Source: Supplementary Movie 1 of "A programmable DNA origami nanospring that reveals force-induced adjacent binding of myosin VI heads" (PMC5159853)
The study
The authors build a coil-shaped spring from folded DNA (two-helix bundle, about 300 nm long at rest) and use it to apply force to single motor proteins while imaging them by fluorescence.

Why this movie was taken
It is part of the mechanical calibration of the spring; there are no cells and no motor protein. One end of a nanospring is fixed to the cover glass and the other carries a 200 nm fluorescent polystyrene bead (right bead), held by an optical trap whose centre is fixed. A piezo stage moves the cover glass along one axis as a triangle wave (0.2 Hz, amplitude 2.5 µm). A second fluorescent bead stuck to the glass (left bead) reports the glass position. Only the beads are expected to be visible. Single panel, greyscale, EMCCD camera, recorded at 30 Hz; many file frames are repeats, so file frame number may not give real time. No clock or scale bar.

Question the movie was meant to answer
How does the position of the trapped, spring-tethered bead behave relative to the glass-stuck bead as the cover glass is moved?

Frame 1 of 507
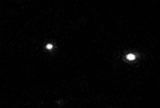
The system is a single DNA nanospring, a coil of two bundled helices, linking the cover glass to a bead held in an optical trap. The trap acts as a second spring: when the nanospring pulls, the bead shifts from the trap centre until the trap's restoring force equals the DNA tension, so bead displacement reads out force. A coil of this kind should extend at low force by unwinding its turns, and should stiffen once the turns are drawn out and the DNA backbone itself must stretch. The stage will carry the glass, and the spring's anchor with it, back and forth, testing how much of that motion the spring passes to the trapped bead.

In this frame both beads are present and separate: the glass-stuck reference on the left and the larger-looking, slightly elongated trapped bead on the right. The nanospring and its anchor point are not visible, so the gap between the beads is not the spring's length; the reference bead reports only where the glass is. A single frame fixes neither the trap centre nor the phase of the stage cycle, so whether the spring is slack or under tension is still unknown. These positions are the starting point for comparison.

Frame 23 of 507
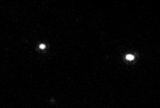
The nanospring starts out pulling the trapped bead rightward and lets go as the glass moves left. The stage carries the glass left at a steady rate, so the reference bead shifts by a little more than its own image width, and a faint spot on the glass keeps pace. In the first few frames the trapped bead follows by about two-fifths of the glass movement; it then slows and stops while the glass continues. Its total leftward shift is about a seventh of the glass's, roughly twenty times its jitter.

A bead that relaxes quickly and then holds still means that tension was falling: the anchor began to the bead's right with the spring loaded, and its approach let the coil shorten and the bead settle toward the trap centre. A spring being drawn taut leftward should instead pull the bead farther as the ramp continues. The early coupling of two-fifths puts the tether's local stiffness at roughly two-thirds of the trap's, so the spring was already well engaged at the start. The later plateau alone cannot separate a slack coil from a very soft one.

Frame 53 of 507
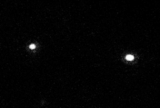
The nanospring is still absorbing the glass motion while passing almost no force to the trapped bead. The glass carries the reference bead left by about one and a half bead-image widths at a constant rate, so this is still the same ramp, and the faint surface spot keeps pace. The trapped bead holds its position within its jitter for nearly the whole interval, so trap and tether forces remain balanced close to where they were.

This prolonged plateau fits a slack or very compliant coil, with the trap alone setting the bead's position. At 0.2 Hz with 2.5 µm of full travel, the anchor has covered about 1 µm here, well beyond the spring's 300 nm resting length. The anchor is therefore probably passing beneath the bead, with the coil first shortening and then opening out on the other side, but the anchor is unseen. In the last images the bead may begin to edge left, by a few times its jitter, the first hint of tension from the other side. The steep pull expected once the turns are drawn out has not appeared.

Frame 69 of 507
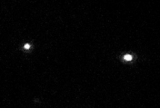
The nanospring is now pulling the trapped bead leftward, ending the plateau in which the coil absorbed nearly all of the glass motion. The glass continues left at a roughly steady rate, carrying the reference bead a little less than its own image width. The trapped bead barely responds at first, then moves left faster and faster. Overall it covers about a third of the glass displacement, but over the last few frames it covers more than half, a shift clearly beyond its earlier jitter.

A constant-stiffness spring in a linear trap would pass on a fixed fraction of the motion. This rising fraction instead indicates a tether that stiffens as it extends, probably because the coil's turns are nearly drawn out and further extension strains the DNA backbone. It supports the idea that the anchor has passed to the bead's left. Fluid drag should stay constant on a steady ramp, so it cannot explain the late onset. Sticking to the glass remains possible, but it would normally make the bead move one-to-one, and the reverse stroke should show whether the bead returns.

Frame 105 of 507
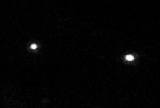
The glass reverses direction, and the nanospring hands the bead back to the trap. The glass first carries the reference bead slightly farther left, turns, then moves right, ending about one bead-image width from its previous position. Around the turning point the trapped bead makes roughly three quarters of the glass's movement, so the extended spring is locally about three times stiffer than the trap. As the glass returns, the bead recovers quickly at first, then nearly stops while the glass keeps moving. The coil is probably regaining its turns and compliance as tension falls.

When the glass passes its earlier position on the return stroke, the trapped bead is also back where it was, within jitter. Bead position therefore follows spring extension reversibly, without obvious hysteresis. Since drag reverses with the glass, this match also makes it a minor contributor. Lasting adhesion to the glass, considered earlier, now looks unlikely because the bead decouples again. The anchor and the spring itself remain unseen.

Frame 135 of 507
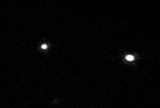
The nanospring is back in its compliant state, so the trap alone now sets the bead's position. The glass carries the reference bead right at a constant rate, by a little over one and a half bead-image widths, and the faint surface spot keeps pace. The trapped bead shifts by no more than a few percent of that distance, within its jitter.

This is the return-stroke counterpart of the earlier plateau, so the loss of coupling depends on where the anchor is, not on which way the glass moves. The coil's effective stiffness along the stage axis is then at most a few percent of the trap's, against about three times the trap's near the turning point. Regained turns probably explain the drop, though an anchor close beneath the bead would also exert little sideways pull. If the anchor is crossing to the bead's right, the coil should eventually tighten and draw the bead right, but there is no sign of that yet.

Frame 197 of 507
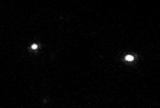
The nanospring now pulls the trapped bead the other way: at the right-hand end of the stroke it draws the bead rightward, then releases it. The glass first carries the reference bead right by about four-fifths of its image width, turns, then carries it steadily left by a little over two widths. The trapped bead starts to move right as the turn nears, following by about a third of the last glass movement and peaking with the glass. It relaxes along the same course afterward and then holds almost still while the glass keeps going.

The pull is more than fifteen times the bead's jitter and peaks at roughly three-tenths of the leftward pull at the left-hand turn. It mirrors the release seen on the first leftward ramp, which now reads as the end of an earlier right-hand loading. The force on the bead thus changes sign across a nearly force-free middle, as expected if the anchor sweeps beneath the bead and emerges on its right. The weaker pull here suggests that the sweep is somewhat off-centre, so the glass reverses before the turns are drawn out as far as on the left. If extension sets the force, steep coupling should return farther left.

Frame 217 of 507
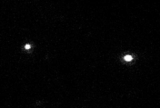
The nanospring is engaging again on the second leftward stroke, and the trapped bead is starting to be pulled out of its balance position. The glass moves left in nearly equal steps, carrying the reference bead about one image width. The trapped bead first holds still, then shifts left by growing amounts, about a fifth of the glass movement overall and roughly two-fifths in the last step. The earliest shifts lie within jitter, but the accumulated one exceeds it.

This meets the expectation that coupling would return farther left, and it repeats the soft-then-stiff response of the first stroke. The DNA coil probably survived the earlier stretch and regained its turns, and is now running out of turns to unwind. Geometry may contribute too: as the unseen anchor moves sideways, the tether leans toward the stage axis, directing more of its tension along it. The spring is not yet as dominant as at the first left-hand turn.

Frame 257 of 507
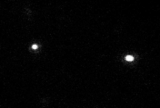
The nanospring reaches its stiff state at the second left-hand turn, then lets the trap take the bead back. The glass carries the reference bead nearly another half image width left, then reverses and carries it about one and a half widths right. On the way to the turn, the trapped bead makes about four-fifths of the glass movement, and in the images either side of the turn it moves almost one-to-one with the glass. When the glass passes its earlier position again, the bead is also back to within a few percent of its excursion. It then follows by about two-fifths, and finally by less than a tenth as the glass keeps moving.

The match with the first cycle shows that the stiffening is reproducible: the spring again becomes several times stiffer than the trap, then soft. The glass turns slightly farther left in these images than in the first cycle's and the bead is pulled farther, with almost no further lengthening of the tether, as expected of a coil nearing its full length. Its attachments evidently held. The coil's turns are probably drawn out near the extreme and re-form as tension falls, leaving little sign of lasting damage or slow refolding on this timescale. Adhesion could also move the bead one-to-one, but it would have to form and release at nearly the same glass position each time, so it remains a poor explanation.

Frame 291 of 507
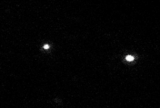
The nanospring has returned to its compliant state on the second rightward stroke, and the trap again holds the bead almost alone. The glass carries the reference bead right by nearly two image widths at a constant rate, with the faint surface spot keeping pace. Over most of that distance the trapped bead shifts by no more than a percent or two of the glass movement, so the residual coupling seen just after the turn has faded.

This repeats the plateau of the first return stroke. The low-force compliance therefore survives a second stretch into the stiff regime, as expected if the coil's turns re-form rather than being permanently pulled out. Slack from an anchor passing beneath the bead could contribute, and the bead alone cannot separate the two. In the last image the bead edges right by about a tenth of the glass step, a few times its jitter. That is the direction and glass position at which the tether began to pull rightward in the first cycle, so loading from the other side is probably starting again.

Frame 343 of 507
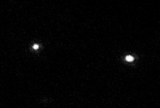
The nanospring draws the trapped bead rightward through the second right-hand turn and then hands it back to the trap. The glass carries the reference bead right by about half its image width, reverses, and then carries it about two widths left. Up to the turn the trapped bead moves right by more than a quarter of the glass movement, and by about two-fifths nearest the turn. It returns as the glass comes back, and then holds nearly still, ending almost where it was before the pull.

The rightward pull is more than fifteen times the jitter and repeats the first right-hand turn in size and glass position, so a coil that merely stays slack here cannot explain it. The spring is loaded at both ends of the stroke, in opposite directions, and strongly only at the left, where the anchor travels farther from the trap axis. Reversal alone does not load the spring: the tug builds before the turn and fades after it at the same glass positions. Viscous drag, probably only femtonewtons, would instead change sign with the glass. The spring should engage leftward again farther on.

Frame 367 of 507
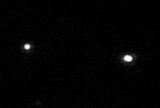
The nanospring is taking up load for a third time, met as predicted once the glass has gone farther left. The glass moves in nearly equal steps, carrying the reference bead about one and a third image widths. Over the first half or more of that distance the trapped bead only creeps left, by about a twentieth of the glass movement, then shifts by growing amounts: about a quarter of the glass movement, then nearly half. Its total shift, about a sixth of the glass's, far exceeds the jitter.

In a linear trap, a share of nearly half puts the tether's local stiffness along the stage axis close to the trap's, so the two springs are approaching parity. Until then, nearly all of the glass movement went into changing the anchor-to-bead distance, probably by opening coil turns and tilting the tether. The same gradual engagement on a third stroke argues for an intact, re-formed coil; a permanently unwound one should engage later. Three-quarters coupling should follow if the glass continues left.

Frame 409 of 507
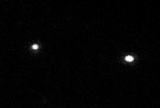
The nanospring reaches its stiff state for a third time at the left-hand turn, as predicted, then returns the bead to the trap. The glass carries the reference bead about a third of its image width farther left, and the trapped bead makes roughly four-fifths of that movement. The spring is therefore locally about four times stiffer than the trap, similar to the earlier cycles. The glass then reverses and moves about one and a half widths right. The trapped bead follows by about four-fifths at first, then by a half, a quarter or less, and finally by about a tenth.

When the glass passes its starting position again, the bead is back to within a few percent of its excursion. Three loadings ending at a similar high stiffness argue against cumulative unwinding or a slipping anchor. The turns are probably drawn out near the extreme and re-form as tension falls, although tether tilt may also shape the curve. The glass itself moves at the same steady rate throughout, so the bead's slowing comes from the tether's loss of stiffness.

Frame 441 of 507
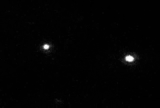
The nanospring is back in its compliant state for a third return stroke, so the trap again sets the bead's position almost alone. The glass carries the reference bead right in nearly equal steps, by about one and three-quarter image widths. The trapped bead stays level over most of that distance; the one-tenth coupling left at the end of the previous interval has faded. Near the end it begins to edge right, by several times its jitter, at about the glass position where the rightward pull began in the two earlier cycles.

Taken with the roughly four-fifths coupling at the left turn, the level stretch means the tether's stiffness along the stage axis falls from several times the trap's to about a percent of it or less, a drop of at least a hundredfold. Re-formed coil turns probably account for part of it, and slack while the unseen anchor passes beneath the bead for another part. The repeat after three loadings supports a coil that recovers elastically: over this range its ends can move far with little change in force.

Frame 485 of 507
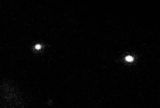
The nanospring pulls the trapped bead rightward at the third right-hand turn, then slackens and leaves it to the trap. The glass carries the reference bead about half its image width right, turns, then carries it nearly two widths left. The trapped bead moves right with growing steps, following about two-fifths of the glass movement nearest the turn. It falls back by about as much on the return, then holds level as the glass continues.

The rightward pull is about twenty times the jitter and matches the two earlier right-hand turns and the release that opened the movie. The anchor therefore reaches the bead's right side and loads the spring there, with near-zero sideways force in between. At two-fifths coupling the tether's local stiffness is about two-thirds of the trap's. The turns are probably only partly drawn out here, whereas at the left turns the spring becomes several times stiffer than the trap.

A diffuse glow enters behind the reference bead against the direction the glass is moving, so it is probably an out-of-focus bead in solution. The trapped bead shows no response to it.

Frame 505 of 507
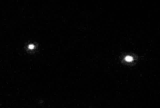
The nanospring is beginning its fourth leftward loading as the recording nears its end. The glass moves left steadily, carrying the reference bead slightly more than one image width, and the faint surface spot keeps pace. The trapped bead holds still for about the first half, then moves left by growing amounts. Its total shift is about a fourteenth of the glass movement, roughly ten times its jitter, and over the last few images it follows by a little more than a tenth.

The trap still dominates and the coil absorbs most of the anchor's motion, but tension has started to build. The onset comes at the glass position at which the three earlier leftward loadings began. The coil therefore still engages at its original extension after three stretches, with no sign of lasting lengthening. Stiffening itself has not been reached on this stroke, so the evidence for its reversibility rests on the three completed left-hand turns.

The diffuse glow brightens, then fades while the glass-bound spots persist, supporting its reading as an out-of-focus particle drifting through solution.

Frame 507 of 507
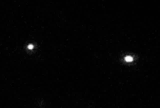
The nanospring is lightly loaded, early in its fourth leftward engagement, when the recording stops. The glass carries the reference bead another tenth or so of its image width left, while the trapped bead keeps the small leftward displacement it has gained. Over so small a step a coupling of one or two tenths cannot be told from jitter, so these last frames neither add to nor weaken the onset.

Across the movie, the trapped bead ignores the glass motion through the middle of each stroke. It follows steeply to the left near each of the three left-hand turns and more gently to the right near each right-hand one, then returns. That makes the tether a reversible, strongly nonlinear spring that pulls in both directions: almost no sideways force through the middle, then several times stiffer than the trap at the left extreme. The coil's turns probably draw out and re-form each cycle. The anchor is unseen and the trap stiffness is not given, so the beads give no absolute force, and tether tilt or slack may shape part of the response.

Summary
A DNA nanospring and an optical trap act on the bead in series: the bead rests where DNA tension equals the trap's restoring force. As the stage carries the spring's anchor back and forth, the bead's share of the glass motion reports how stiff the tether is relative to the trap.

The movie opens with the spring pulling the bead rightward and letting go (frames 1–23). The tether then passes on almost no motion (23–53) and engages progressively to the left (53–69). Around the left turn the bead makes about four-fifths of the glass movement (69–105), so the tether is several times stiffer than the trap. It then returns the bead to the trap, stays soft (105–135), and pulls the bead more gently to the right around the right turn (135–197). The cycle repeats with left turns near frames 75, 226 and 378 and right turns near 150, 302 and 451. A fourth leftward loading is just starting when the movie ends (485–507). The roughly 150-frame period fits 0.2 Hz at 30 Hz, so the file runs in real time for about 17 s, although many images in the middle are held for about five frames.

The coil's turns probably draw out and re-form each cycle, though the spring is never visible.

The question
The glass-stuck bead follows the stage's triangle wave, whereas the trapped bead does not. It stays level through the middle of each stroke (frames 23–53, 105–135, 257–286, 409–434). It moves left increasingly steeply near each left turn (53–105, 217–257, 367–409) and right, by about three-tenths as much, near each right turn (135–166, 291–317, 441–465). After allowing for slow drift, positions on the two stroke directions agree at matching glass positions to within a few percent of the full excursion. Its response is therefore nonlinear, two-sided and, over a cycle, reversible.

The movie answers the positional question clearly. It answers the mechanical one partly: without the trap stiffness it gives no absolute force. If 2.5 µm is the full stage travel, which suits the size of the bead images, the bead is displaced by about 0.35 µm at the left turns and 0.1 µm at the right ones.

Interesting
1. The two-sided pull locates the unseen anchor. Midway between equal leftward and rightward pulls, it should lie beneath the trap; this falls only about 0.2 µm from the middle of the stroke, so the sweep is slightly off-centre. On that scale the sideways force stays near zero until the anchor is about 0.4 µm from the trap axis, close to the resting spring plus the bead's radius, so much of the plateau may be slack (moderately sure). The tether then spans roughly 1 µm at the left turns, where it hardly lengthens further. A labelled spring or a known bead height would test this.

2. Loading and unloading coincide over three cycles, suggesting that the coil re-forms faster than the stage moves. I am fairly sure there is no large hysteresis, but jitter could hide a small one. A related four-helix nanospring calibrated by acoustic force spectroscopy is also soft and then steeply stiffening (PMC13016605). Faster ramps, larger stretches and many cycles would test for slow refolding or fatigue.

3. The trapped bead drifts steadily across the stage axis by about a quarter of its image width, and by less leftward along it, while the reference bead barely does. The drift looks real; trap-pointing drift is my guess, and slow change in the tether is less likely. The trapped bead also stays elongated even when unloaded, possibly a doublet, which would alter trap stiffness. An untethered trapped bead and power-spectrum calibration would check both.

